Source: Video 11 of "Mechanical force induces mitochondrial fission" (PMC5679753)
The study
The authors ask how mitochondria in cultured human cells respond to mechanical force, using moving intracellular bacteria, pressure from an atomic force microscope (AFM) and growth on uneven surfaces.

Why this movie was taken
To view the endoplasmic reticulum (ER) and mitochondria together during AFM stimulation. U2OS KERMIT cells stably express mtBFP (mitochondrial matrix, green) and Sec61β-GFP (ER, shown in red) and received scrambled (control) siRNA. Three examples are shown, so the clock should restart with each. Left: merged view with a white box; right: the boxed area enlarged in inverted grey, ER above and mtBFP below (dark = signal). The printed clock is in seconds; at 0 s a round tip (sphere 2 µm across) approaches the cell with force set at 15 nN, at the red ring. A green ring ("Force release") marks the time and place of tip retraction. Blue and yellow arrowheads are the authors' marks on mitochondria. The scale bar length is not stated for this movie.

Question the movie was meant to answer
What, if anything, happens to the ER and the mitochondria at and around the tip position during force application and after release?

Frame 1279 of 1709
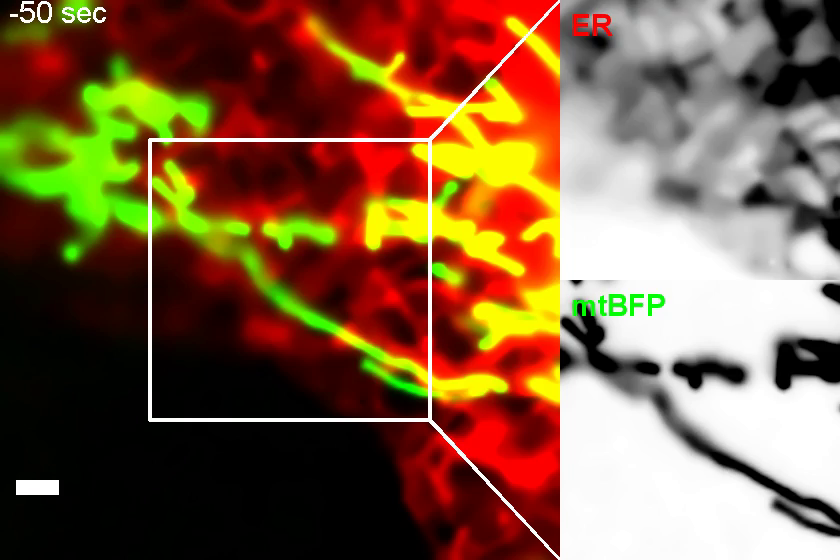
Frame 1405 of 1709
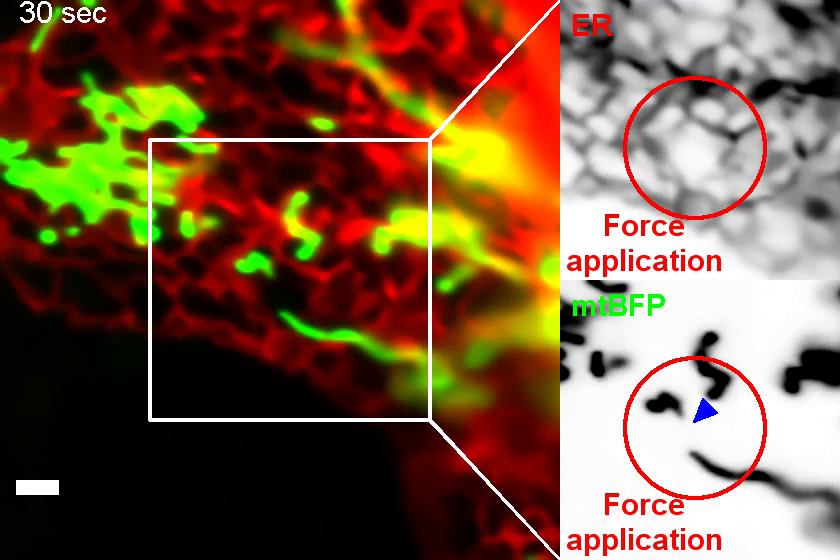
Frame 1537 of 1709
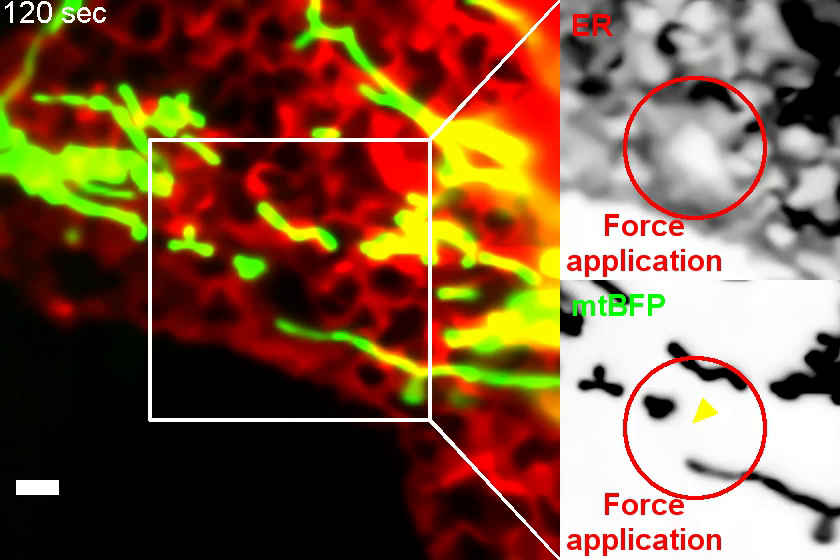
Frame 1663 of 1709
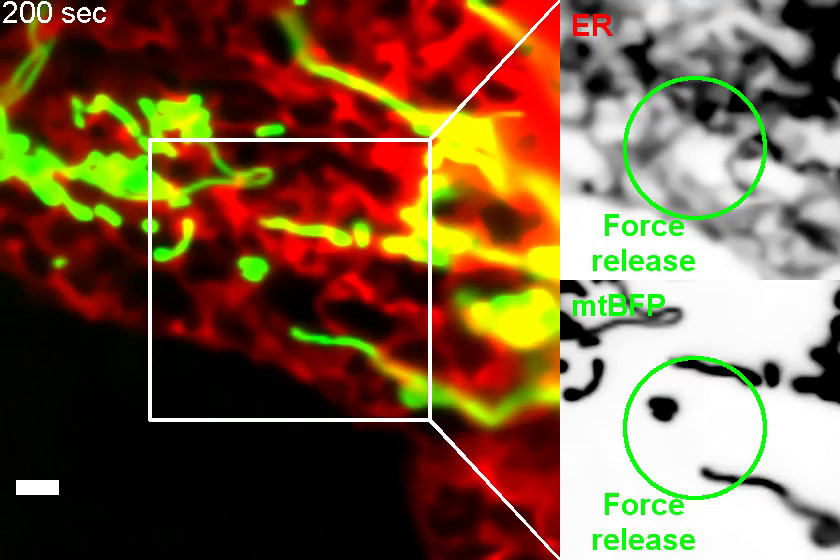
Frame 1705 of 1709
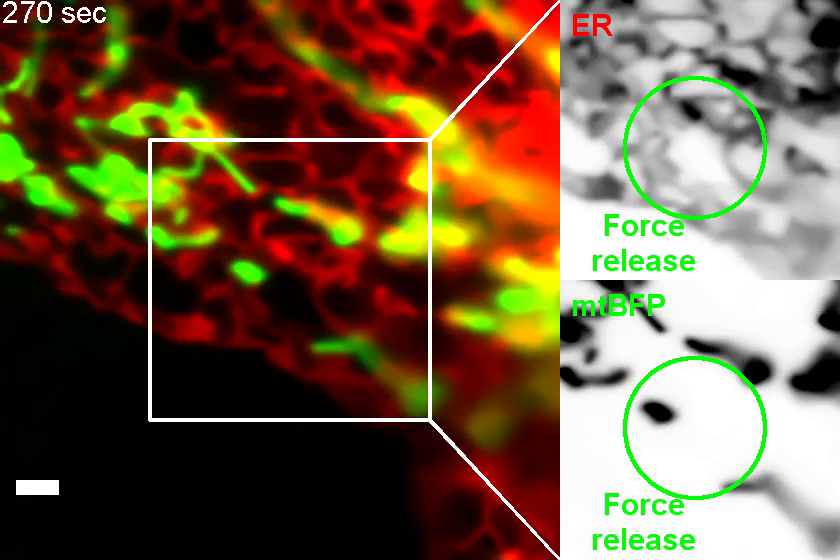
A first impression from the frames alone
The ER opening outlasts the force in one cell, although the ER refills in another. Seen: ER covers the spot at −10 s, opens at 0 s, stays sparse under force, and an opening is still there at 270 s, 90 s after release. In Example 2 tubules cross the former contact within about 20–80 s of release. Inference: the tip may leave a local change that outlasts indentation, such as compacted cortical actin, lost microtubule tracks or altered ER attachment, to a degree that varies between cells. The thin margin also contains ordinary ER polygons of similar look, so a natural polygon settling there remains possible.

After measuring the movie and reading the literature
ER gap outlives the press in one cell
When a 2-micrometre ball pressed on three cells and was lifted, the internal membrane network refilled the spot within about 50 to 80 seconds in two cells, but in the third a gap about the size of the contact stayed open for all 90 seconds filmed, for a reason the movie cannot show.

Three limits come first. The persistent gap occurs in 1 of 3 contacts. No channel shows cell thickness, cytoskeleton or the tip, so the cause cannot be tested. And filming stops 90 s after release.

Pressing a 2 µm ball on the thin edge of a cell sweeps the ER from under it; the paper says so. It does not discuss what the ER does when the ball is lifted. I measured ER signal at the ring centre in the unannotated left panel. In all three cells it collapses between -10 and 0 s. Two cells then refill: in Example 1 the disc-to-surround ratio climbs from 0.14 to 0.99 within 60 s of the last force frame, and in Example 2 from 0.38 to 1.05 within 90 s. In Example 3 it is 0.10-0.25 under force and 0.11-0.23 in all ten frames after release. The hole keeps an inscribed radius near 20 px, about 1 µm on my scale estimate, close to that of the tip. Nearby ER stays bright, so bleaching or defocus is not the cause. The observation stands.

Was it an ordinary ER polygon? In the same cell none of about 82 matched untouched discs was as empty over the same period, and 1 of 19 comparably empty tracked openings was still open 90 s later. Against this, two untouched places in that cell, and one in each of the other cells, did stay open that long under looser criteria, so lasting ER-poor places exist. A chance polygon exactly at the contact, opening at contact, is unlikely but not excluded.

The mechanism is open. ER edged inward after release (annulus 28 to 42), then withdrew to 20. From tubule-spawning rates published for COS7 cells (PMC11494354) I estimate a few attempts at crossing in 90 s, so plain slow refilling is possible though somewhat lucky. A dent, apposed membranes or altered cytoskeleton would also do; the hole's floor intensity does not separate them. Lifeact signal rose again at all 7 released contacts of a companion movie, which argues against lasting dents as a rule, but most of those cells were drug-treated. A late or incomplete retraction is not excluded: the step at 180 s is small, and the sharper border and shifted hole after release are weak counter-evidence, since both also occur under force.

Figure 4A stops at the first release frame for Examples 1 and 2 and omits Example 3. I found no report of ER refilling after a press. What is new is small: one contact whose ER gap outlasted the marked force. That the tip left a lasting local change is inference.

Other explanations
1) A natural ER polygon or ER-poor pocket at that spot (~10%). For: polygons fill this margin; two untouched places in the same cell and one in each other cell stay open 90 s. Against: it opens at contact, at the contact, without an ER-filled interval; 0 of ~82 matched discs is as empty.
2) The cell stayed dented, or its membranes stayed apposed or perforated (~25%, part of the local-block version). For: size unchanged, floor 1-8 grey levels against 0 outside. Against: other ER-free areas have similar floors, so the floor does not discriminate; Lifeact signal at 7 of 7 released contacts in video 16 rises again, though five of the examples there are in cytochalasin D. No volume marker.
3) Tip retracted late or incompletely (~10%). For: small step at 180 s (disc 7 to 10, annulus 28 to 35) against Example 1 (annulus 30 to 58). Against: marked retraction is 60 s after the fission mark, close to the authors' stated 50 s; borders sharpen and the hole shifts off centre, although sharp and off-centre frames also occur under force (30-60 s). Not directly testable.
4) Focus, bleaching or display scaling (<5%). Against: surrounding ER stays at 73-118 while the hole is at 4-15.
5) An unlabelled organelle fills the gap (~5%): not testable.

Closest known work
PMC5679753 (source, opened): same movie; reports ER displacement under force; says nothing on the ER after release in the passages read. PMC11494354 (opened at passages): how ER polygons are crossed by new tubules in COS7 cells; the nearest outside paper; no mechanical clearing. PMC6453879 (opened at passages): AFM with spinning-disk imaging of membrane and cytoskeleton during indentation; mentions residual damage only in general; no ER. Not opened, search openings only: PMC9815655 (permanent deformation after repeated loading, whole cells), PMC8355327 and PMC5705721 (ER tubule dynamics), PMC5490010 and PMC10959525 (transcellular tunnels). What is left as new: after release, ER refilling in 2 of 3 contacts and its absence for 90 s in 1 of 3.

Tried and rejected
Fixed-grid dwell times undercount openings that move, so openings were tracked; this revealed long-lived ER-poor places in Examples 1 and 2 and lowered the claim. Hole floor intensity as a proxy for thinning does not discriminate. Hole-size ranks were dropped because the control set included area outside the cell (radius 31-38 px in every frame). Lifeact in video 16 as a dent marker is context only: most examples are drug-treated and Lifeact is not a volume marker. Drifting the tip site in tracking makes Examples 1 and 2 look less refilled because it seeks nearby gaps; fixed-site numbers are used for refilling and both are reported.

